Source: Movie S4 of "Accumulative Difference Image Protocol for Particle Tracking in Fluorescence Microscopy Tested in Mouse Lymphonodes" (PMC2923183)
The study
The authors develop software to detect and track small bright objects in noisy fluorescence movies, and test it on nanoparticles in cultured cells and on lymphocytes in mouse lymph nodes.

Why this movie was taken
It is a wide-field example of the nanoparticle test, not the lymph node one. Human lung epithelial cells (called A30 in the methods) were given solid lipid nanoparticles (tripalmitin matrix) carrying a coumarin dye. Single grey channel, single panel, no printed clock or labels; brighter means more coumarin signal. The paper takes the distinct bright spots, about the size of the microscope's point spread function, to be probably endosomes holding many nanoparticles; it attributes the diffuse background probably to dye released inside the cells. Field 120 × 120 µm (256 × 256 pixels, about 0.47 µm per pixel). The methods give 0.85 s per frame for these experiments; 453 frames would then be about 6.4 min, if every frame was kept. The imaging mode and excitation for this movie are not stated.

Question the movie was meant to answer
How do the bright spots move over time, individually and relative to one another and to the cells?

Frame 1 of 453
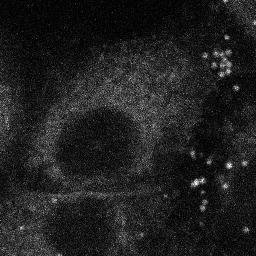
These lung epithelial cells have taken up coumarin-loaded lipid nanoparticles, and the dye now sits in two pools. A diffuse pool fills the cytoplasm and leaves the large, rounded nuclei dark. This fits the paper's suggestion of dye released inside the cells; a lipophilic coumarin would probably partition into internal membranes such as the ER, densest around the nucleus. A brighter seam runs between the central cell and the one below it, probably where their edges meet or overlap.

The second pool is compact: roughly two dozen spots, probably endosomes each packed with many particles. In epithelial cells generally, such vesicles jiggle within the crowded cytoplasm, pause on tethers, or are hauled along microtubules by dynein and kinesin, maturing toward lysosomes. The movie asks which of these behaviours the spots show, and whether neighbours move together.

At the start, the spots are unevenly distributed. About ten crowd together off the central cell's upper flank, and others form pairs, a short chain and scattered singles farther down, mostly where the diffuse signal is weak. They may lie in thin cell margins, in neighbouring cells or on the surface; one frame cannot say. Nor does it reveal motion. At the stated scale the central nucleus would span nearly 40 µm and each spot about 2 µm, well above a point spread function. A published close-up of these same spots, labelled 15 µm wide, implies a scale roughly 2.5 to 3 times smaller, so distances are probably overestimates.

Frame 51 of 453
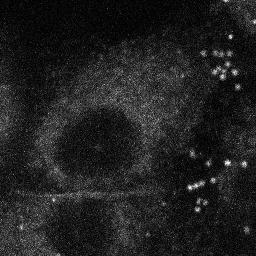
Individual vesicles are moving independently while the cells hold still: both nuclei and the seam between the cells stay in place, so stage drift or cell migration cannot explain the displacements. The clearest traveller is the lone spot beside the chain, which curves steadily toward the chain, ending about 6 µm from its start over some 43 s (if scale and timing hold). Its persistent path suggests motor-driven transport, probably with pauses or drag, though sampled positions cannot exclude a drifting tether.

Four spots just above it barely shift, perhaps tethered or trapped. The chain bends, then straightens into a row, and the pair below loosens into a trio, probably joined by the faint spot that lay between them. In the upper cluster, lower members spread apart while the top row holds. Such rearrangement suggests separate, loosely associated vesicles rather than a rigid aggregate, and makes fixed surface debris less likely for the movers.

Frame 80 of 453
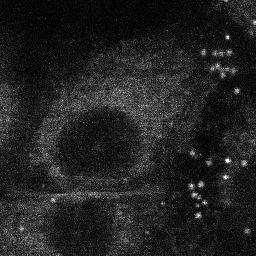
The vesicles keep moving independently, but the traveller has reversed. It leaves the chain it had approached, moves outward quickly, then turns in a shallow arc, ending about 6 µm away after some 25 s (if scale and timing hold). Its quickest stretch, roughly 0.7 µm/s, is within the range of microtubule motors in other cells. Reversal could mean competing kinesin and dynein or a track switch, but free or tethered wandering also fits, so I now hold the motor reading less firmly.

The chain breaks up from within: its middle vesicle slips out toward the group below while both end members stay nearly in place, so no rigid link held the three together. In that group, one bright spot resolves into two dimmer ones moving apart, more likely two overlapping vesicles separating than fission, while the lowest member backs away.

The upper cluster's lowest vesicle makes the sharpest run: it waits about 3 s, then crosses some 4 to 5 µm beneath its neighbours toward the central cell in about 6 s, peaking near 0.9 µm/s, and nearly stops. The vesicle it reaches climbs about 3 µm as it arrives, perhaps displaced or pulled separately, and the lower members settle into a flatter arc. The row above stays nearly static. With the nuclei, the seam and the four slow vesicles barely shifting, local forces, not whole-cell motion, drive these changes.

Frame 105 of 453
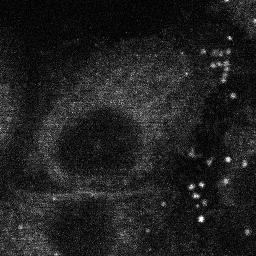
The vesicles in the upper cluster regroup again because one climbs while two others sink. The outermost vesicle of the lower arc glides inward and up toward the static row, slowly at first, then at about 0.3 to 0.4 µm/s, covering nearly 5 µm in 21 s (if scale and timing hold). Its steady heading could reflect a motor or a tether under tension, since neither is visible. Meanwhile two vesicles farther along the arc creep 2 to 3 µm the other way. The arc thus folds into a short row with a tail of vesicles hanging from its end, still six vesicles in all, so the tail forms by rearrangement rather than by gain. Opposed movement, beneath a fixed row, argues against local bulk flow carrying everything along.

The earlier traveller slows to about 2 µm of net drift, so its fast run was an episode rather than a sustained state. In the lower group, two neighbours close up into a single spot; vesicle fusion cannot be told from overlap at this resolution. The cells' nuclei and seam still hold their places.

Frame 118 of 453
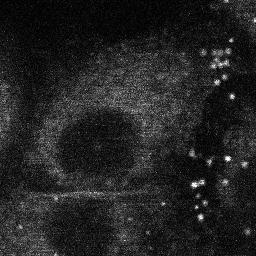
The vesicles in the lower group exchange places, and this exchange argues against fusion. A bright, slightly elongated spot, probably the merged pair noted earlier, separates: a brighter member rises about 4 to 5 µm to the two vesicles above, while a dimmer one stays behind. The mover leaves abruptly, covering perhaps 2 to 3 µm in under 2 s, then slows as it slots between its neighbours and finally overlaps one of them (if scale and timing hold). Such a start-and-stall run fits a brief motor pull, though recoil of a tether would look similar. Two overlapping vesicles are now the simpler reading of the earlier single spot.

In the upper cluster, the hanging tail shortens as its top vesicle probably joins the block above, while the tip swings about 3 µm toward the central cell. The total stays near ten, so this is probably regrouping rather than gain or loss. The static row, the four slow vesicles, the nuclei and the seam still barely move, so the driving forces remain local.

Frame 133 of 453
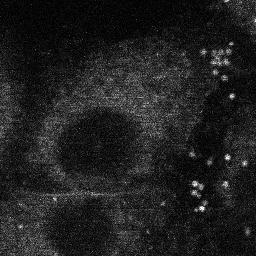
The lower vesicles reverse course within one group: as one leaves, its neighbour heads the opposite way. The bright member that had absorbed the earlier mover opens into two dimmer spots, and one drops about 4 µm in some 4 s, late in the interval, back along the line of the earlier ascent (if scale and timing hold). This supports overlap over fusion, and probably marks a return trip by that mover, though identity was lost while they overlapped. Meanwhile the lowest vesicle creeps, then climbs at about 0.4 µm/s with a peak near 0.7 µm/s beside a faint neighbour, covering roughly 4 µm in all.

Opposed, nearly simultaneous runs along one axis rule out a shared flow. They fit bidirectional traffic on microtubules, possibly one bundle, although no track is visible.

In the upper cluster, the tail's tip vesicle moves about 5 µm up to the block, not steadily but in a burst: after about 2 s it runs near 1 µm/s for some 3 s, then slows to a halt against the block. Its partner stays put. The static row, slow vesicles, nuclei and seam hold.

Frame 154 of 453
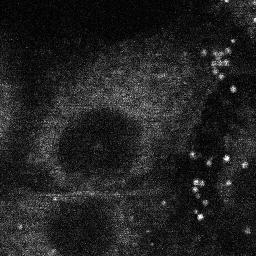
Two lower vesicles now backtrack: both climb first, then descend at staggered times. The one that had just dropped rises about 3 µm in roughly 3 s and overlaps the bright member above. A spot separates downward again later, probably the same vesicle. The bright lowest vesicle climbs about 1.5 µm to overlap its neighbour, then retreats past a faint vesicle that barely moves. Its quickest step is near 1 µm/s and then it slows, ending about 5 µm below its highest point (if scale and timing hold).

Burst, slowing and reversal fit switching between opposing motors, but a vesicle sprung back by an elastic tether could look similar. The shared initial climb weakens the earlier picture of strictly opposed traffic, although stationary vesicles between them still argue against bulk flow.

Below the upper cluster, a lone vesicle moves about 3 µm toward it in 6 s, then halts short of contact. The cluster, the four slow vesicles, the nuclei and the seam largely hold, so activity remains episodic and local.

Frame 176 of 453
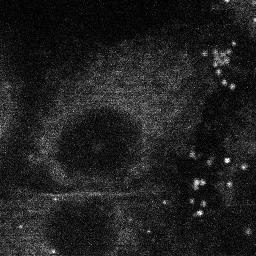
One vesicle in the lower group now shuttles repeatedly to the same place, so its motion looks confined rather than aimed at a distant destination. The vesicle below the bright pair rises until it overlaps them, descends about 5 µm in 7 s, then returns within about 6 s, at most near 1 µm/s (if scale and timing hold). Opposing motors on one track would probably give such shuttling. A tether could pull it back, but something must still drive it outward.

Its neighbours follow other schedules. The vesicle below drops 2 to 3 µm as the shuttler first rises, then climbs back as it descends, while the lowest bright vesicle climbs about 1.5 µm and stalls. A common flow would not produce this.

In the upper cluster, the tail's tip vesicle slips about 3 µm toward the lone vesicle, mostly within 6 s, then stops; the lone one creeps closer. Three slow vesicles beyond the lower group shift roughly 1 µm together, probably from gentle local creep of shared cytoplasm, since the nuclei and seam hold.

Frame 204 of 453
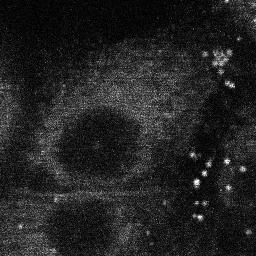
Lower-group vesicles show two tempos of motion, a slow steady climb and a fast out-and-back run. The right-hand member of the bright pair moves up and away at about 0.2 µm/s, covering some 4.5 µm in 20 s before stopping near the next vesicle (if scale and timing hold). Such slow progress could be a motor working against drag or a tether, or carriage by something moving itself. The shuttler seems to park: the elongated bright spot rounds up without a vesicle reappearing below, so shuttling is an episode rather than a fixed rhythm.

The vesicle beneath now makes its own excursion. It creeps, climbs obliquely in a burst near 0.7 µm/s, pauses about 8 s, then drops about 4 µm in 4 s. Its near neighbour stays put, which argues against flow. A pause before the return fits motor switching or release from a transient hold.

In the upper cluster, an outlying vesicle slips outward about 3 µm, mostly early, while the tail's tip and the lone vesicle close up. Three slow vesicles creep again, but unequally, weakening the idea that they move as one.

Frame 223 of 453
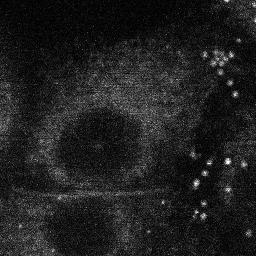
The pair below the upper cluster separates, showing that close contact had not locked its vesicles together. The outer member, probably the former lone vesicle, waits, then moves away from the cluster at about 0.4 µm/s and slows at the end, covering roughly 4 µm. Its partner creeps only about 1 µm sideways, while the vesicle above it barely moves (if scale and timing hold). This reverses the lone vesicle's earlier approach, so the cluster is not a final destination for it. A motor reversal or recoil on a tether could explain the retreat.

In the lower group, a faint vesicle descends about 4 µm to just above the lowest ones, perhaps after a brief return upward, though crowding obscures its path. Its upper neighbour stays put. The shuttler does not visibly re-emerge.

One of the three slow vesicles climbs about 2 µm while another slips slightly downward. These diverging paths now make shared cytoplasmic creep an inadequate explanation. The nuclei and seam hold.

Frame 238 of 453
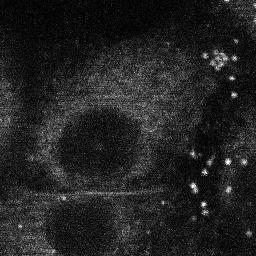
In the lower group, the vesicles again move in sequence. The faint vesicle that had descended last interval climbs back obliquely at about 0.4 µm/s and overlaps its upper neighbour, covering roughly 4 to 5 µm (if scale and timing hold). The brighter vesicle below it waits, then follows about 2 µm upward in the last few seconds, while the faintest one beside it stays low. A staggered start favours separate pulls, perhaps along one shared track, over flow.

The shuttler's parking looks temporary: the elongated bright spot resolves into two touching vesicles, and the pair then pivots. This again favours overlap over fusion, but it is not yet another run.

In the upper cluster, the hanging vesicle draws into the block, while a flanking vesicle steps about 2 µm outward. The inner member of the separated pair jumps about 2 µm toward the cluster in roughly 4 s and stops; its former partner stays. Opposite moves argue against contraction of the whole cluster. The four slow vesicles, nuclei and seam hold.

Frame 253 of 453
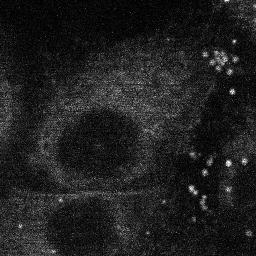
The separated pair now heads back toward the upper cluster, but its two vesicles take turns. The outer one climbs about 2.5 µm, mostly in the first few seconds, stalls, then slips back about 1 µm. The inner one barely moves at first, then covers most of its 3 µm over the last 7 s, reaching the cluster's edge (if scale and timing hold). Since one retreats while the other advances, a shared pull or flow is unlikely. Separate motors or tethers with their own engagement times fit better.

The block itself hardly responds as the newcomer arrives: its members, including the hanging vesicle drawn in earlier, keep nearly the same spacing and shift well under 1 µm on average. The newcomer's move is therefore its own, not part of a contraction or loosening of the cluster.

In the lower group, two vesicles close up, then open into a chain of three dimmer spots. The extra member was probably hidden by overlap, though fission cannot be excluded. The touching pair keeps pivoting without a run. The slow vesicles, nuclei and seam largely hold.

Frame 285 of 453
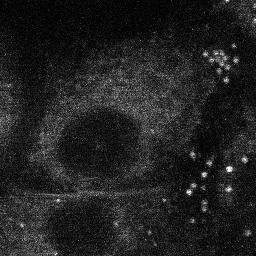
The outer member of the separated pair resumes its return toward the upper cluster, after a long wait. It creeps about 1 µm in 14 s, jumps nearly 3 µm in about 2.5 s (about 1.1 µm/s), slows for several seconds, then advances again at about 0.4 µm/s, covering about 6 µm in all (if scale and timing hold). It is still some 5 µm short of the nearest member. Waiting, then running in steps, fits a motor engaging repeatedly; a reeling tether is possible. Its former partner draws about 2 µm into the block as the hanging vesicle slips outward, so the cluster still exchanges members.

In the lower group, the chain's top vesicle climbs about 3 µm in some 8 s, then wanders upward, leaving two behind, which supports three separate vesicles. The touching pair swings through roughly a right angle and comes apart: the dimmer vesicle rounds the bright one and ends nearly 4 µm away, so contact was no fixed bond.

One of the four slow vesicles descends about 3 µm, mostly in the last 9 s, while its neighbours barely move; "trapped" was too strong for it. A faint spot emerges beside the lower cell's nucleus and stays put, probably a vesicle entering focus. The nuclei and seam hold.

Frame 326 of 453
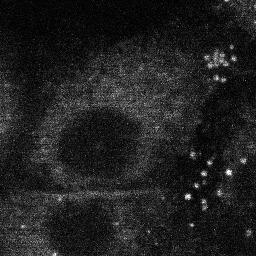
The lower group's vesicles loosen from one another, mostly by slow creep rather than runs. The pair that had just come apart separates by a further 2.5 µm over 35 s: its brighter member creeps downward throughout, while its partner shifts sideways only late (if scale and timing hold). This again favours overlap over fusion. The former chain's faint top vesicle climbs 2 to 3 µm farther. The two it left behind tilt and open by about 1 µm, then swing back, as crowded or tethered vesicles might.

The early traveller, lately one of the slow vesicles beyond this group, becomes mobile again: it waits, moves about 3 µm toward the group in 11 s, then nearly stalls. Its brighter neighbour only creeps downward, so a brief motor pull fits better than shared flow. A vesicle can thus stay almost parked for minutes and still resume transport.

Below the upper cluster, the newcomer probably slides toward the central cell as the hanging vesicle passes to its outer side. The two end side by side, apart from the block, so last interval's return did not anchor it. Nuclei and seam hold.

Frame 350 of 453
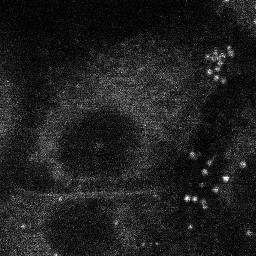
The vesicle that had been above the lower group's brightest member makes the sharpest run of this interval. It waits about 7 s, drops nearly 5 µm in under 4 s (about 1.4 µm/s, if scale and timing hold), backs up slightly, then drops again to settle beside the bright one. Wait, burst and pause fit a motor engaging and releasing, though tether recoil remains possible. Its faint neighbour slips about 2 µm downward only after the first burst and then stops, so the two respond separately.

Two vesicles beyond the group converge at different tempos. The dimmer advances mostly at the start, whereas the bright one creeps about 3 µm over the full 20 s, which suggests drag-limited transport or slow carriage. In the lower cell, a faint vesicle moves 3 to 4 µm along the seam, mostly early, so transport is not confined to the conspicuous groups.

The upper block loosens through separate moves: two members slip 2 to 3 µm toward the two vesicles outside it, one at once and the other about 12 s later, while a third probably shifts about 3 µm inward. The two outside hold still, so no common pull acts on the cluster. Nuclei and seam stay fixed.

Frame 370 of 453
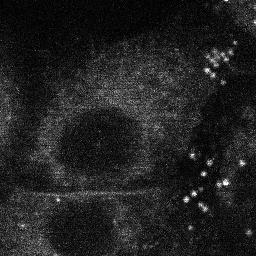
The vesicle that had just dropped beside the lower group's brightest member now jumps partway back, so its stop was a pause. It holds still for about 6 s, then rises nearly 3 µm in under 3 s, at least 1 µm/s, and slips slightly back (if scale and timing hold). Its bright neighbour stays put while the faint vesicle above creeps about 2 µm downward, lining the three up obliquely. Opposite directions and unequal tempos exclude shared flow; a motor switching direction or a released tether could give this rebound.

The two converging vesicles beyond the group nearly touch, each on its own schedule. The bright one creeps down mainly early, whereas the dimmer covers most of its 3 µm in the last 6 s, reversing their earlier tempos.

In the upper cluster, the outermost vesicle moves about 3 µm away, then stops. Two of the last interval's moves also reverse: one member that had slipped out returns about 2 µm to the block early on, and the one that had probably shifted inward slides 3 to 4 µm back outward over some 10 s. Two lower members shift 1 to 2 µm toward the central cell and leave a third behind. The cluster is exchanging positions in both directions, not simply loosening. Nuclei and seam hold.

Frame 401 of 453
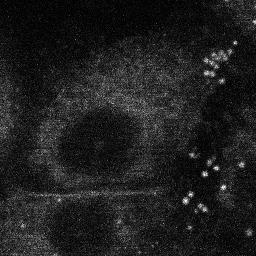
Close contact between the two converging vesicles proves temporary. The dimmer, which is the early traveller, stays beside its bright partner for about 8 s, eases off, then runs some 5 µm in 5 s (about 1 µm/s, if scale and timing hold) and stops beside two slow vesicles, a spot it had not occupied before. The bright one only creeps about 2 µm the other way. This start, burst and halt fits a motor engaging and releasing, with tether recoil less likely for a move onto new ground.

In the lower group, a faint vesicle, probably the one seen creeping earlier, makes one of the longest trips so far: about 10 µm, fastest early at nearly 1 µm/s, then slowing beside the lowest pair. The two brighter vesicles it passes shift little, which argues against flow. That pair then opens to nearly 5 µm apart and closes again within about 9 s, perhaps through a brief pull with elastic recoil.

In the upper cluster, the two detached vesicles pivot while the block's members resolve more clearly. Nuclei and seam hold.

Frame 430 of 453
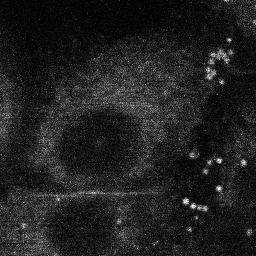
The lower group's vesicles line up into a row of four, mainly because one swings around its bright neighbour. It waits several seconds, descends at about 0.4 µm/s, then slows, covering 5 to 6 µm (if scale and timing hold). It stays roughly 4 µm from the almost fixed bright vesicle, so it might be pivoting on a flexible tether. Their earlier changes in spacing exclude a rigid link, and a curved microtubule track would also fit. The two vesicles it joins only rock in place, while the faint one below slips away about 3 µm, fastest at the end. The row may therefore be a chance alignment rather than a shared track.

Among the slow vesicles, the recent runner climbs another 3 to 4 µm in small steps, so its stop was a pause. Its former bright partner creeps sideways about 2 µm.

The upper block opens into an arc because two members leave its lower side in opposite directions. One crosses about 5 µm to the outer edge at roughly 0.3 µm/s, then stops; the other, on the central cell's side, creeps about 4 µm down throughout to form a trio with the two detached vesicles. The outermost vesicle shifts about 3 µm sideways. Nuclei and seam hold.

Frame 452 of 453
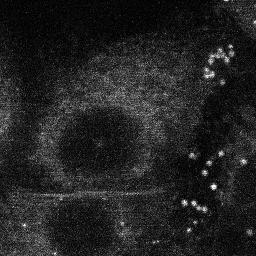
The bright vesicle and the neighbour that swung around it first move together, which strengthens the case for a link between them. Both drop about 2 µm within some 6 s, staying roughly 4 µm apart. The neighbour then waits and climbs about 3 µm over the last 6 s, while the bright one drifts only partway back, still at a similar spacing (if scale and timing hold). A flexible tether or carriage in shared cytoplasm could explain this. The next two vesicles only rock in place, so the row was a passing alignment.

Beyond the group, the probable recent runner waits several seconds, then climbs about 3 µm, while its former bright partner creeps 2 to 3 µm at a near-constant pace. In the upper cluster, the outermost vesicle jumps about 3 µm back toward the block within 4 s and stops; the trio merely pivots.

Nuclei and seam hold to the end. Vesicles keep moving in local, reversible episodes without the groups dispersing, consistent with intermittent motor pulls and tethering, though neither was seen directly.

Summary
These lung epithelial cells hold coumarin in a diffuse cytoplasmic pool and in compact spots, probably endosomes packed with nanoparticles. Over about 6.4 min (if timing holds), the cells barely move while the vesicles keep rearranging locally. A lone vesicle approaches a chain by 43 s, then reverses by 68 s; after minutes almost parked, it runs again near 330 s. Between 88 and 149 s, lower-group vesicles exchange places and shuttle at up to about 1 µm/s. A lone outlier nears the upper cluster by 173 s, retreats, then returns toward it by 242 s, while one cluster member moves out beside it and back. The fastest run, about 1.4 µm/s, falls near 285 s, and one of the longest, about 10 µm, between 315 and 341 s. By the end, the upper cluster has opened into an arc with a trio below, and much of the lower group lies in a row.

Waits, bursts and reversals fit intermittent microtubule motors combined with tethering. In HeLa cells, endosome moves beyond 1 µm are rare without microtubules (PMC3167862); in bronchial epithelial cells even pauses are motor-driven (PMC12937800). Neither motors nor tethers were seen directly here. Spots that merged often separated again, so overlap usually explains them better than fusion.

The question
Partly answered. Individually, the vesicles alternate between holding still, slow creep (about 0.2 µm/s) and short runs, often reversing (frames 51–80, 154–176, 326–350). Over roughly 7–54 s, most mobile vesicles spread faster than free diffusion predicts (typical exponent about 1.25), while two stay within about 0.3 µm throughout. Relative to one another, they move almost independently: even vesicles less than about 4 µm apart have nearly uncorrelated steps (about 0.08), and neighbours run in opposite directions (frames 118–133). One pair is an exception, moving together for about 9 s (frames 430–440). Relative to the cells, displacements are real, because the nuclei and seam shift by only about 0.2 µm overall. Both groups persist without dispersing.

The movie does not show what moves each vesicle, its motion in depth, or securely which cell holds it. Identities are uncertain after overlaps. Absolute distances and speeds are probably overestimated: a close-up of the same spots labelled 15 µm wide implies values roughly 2.5 to 3 times smaller, which would also give a more usual nucleus.

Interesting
1. A mobile vesicle appears to become anchored. One climbs away from the bright pair, stops by about 173 s, and then stays within about 0.6 µm (rms) to the end. This could be capture on a tether or organelle contact; ER tethering is known to slow endolysosomes in other cells (PMC8316374). I am confident in the arrest but not its cause. Faster tracking with labelled microtubules, actin and ER, plus nocodazole or latrunculin, would test it.

2. The groups keep their territories despite vigorous exchange: each group's centre shifts by no more than about 3 µm. They lie mainly where diffuse dye is weak rather than around the central nucleus, and a few slow vesicles start over a neighbouring cell's diffuse cytoplasm. They may be confined to peripheral cytoplasm, or belong to neighbouring cells. Confidence is high for persistence, low for location. Membrane and lysosome markers with 3D imaging would help.

3. A faint point persists within the central nucleus's dark area throughout the movie. It could be dye at a nucleolus, a vesicle above or below the nucleus, or stray signal. Confidence is high that it persists, low for what it is; nucleolar staining and a focal series would distinguish these.

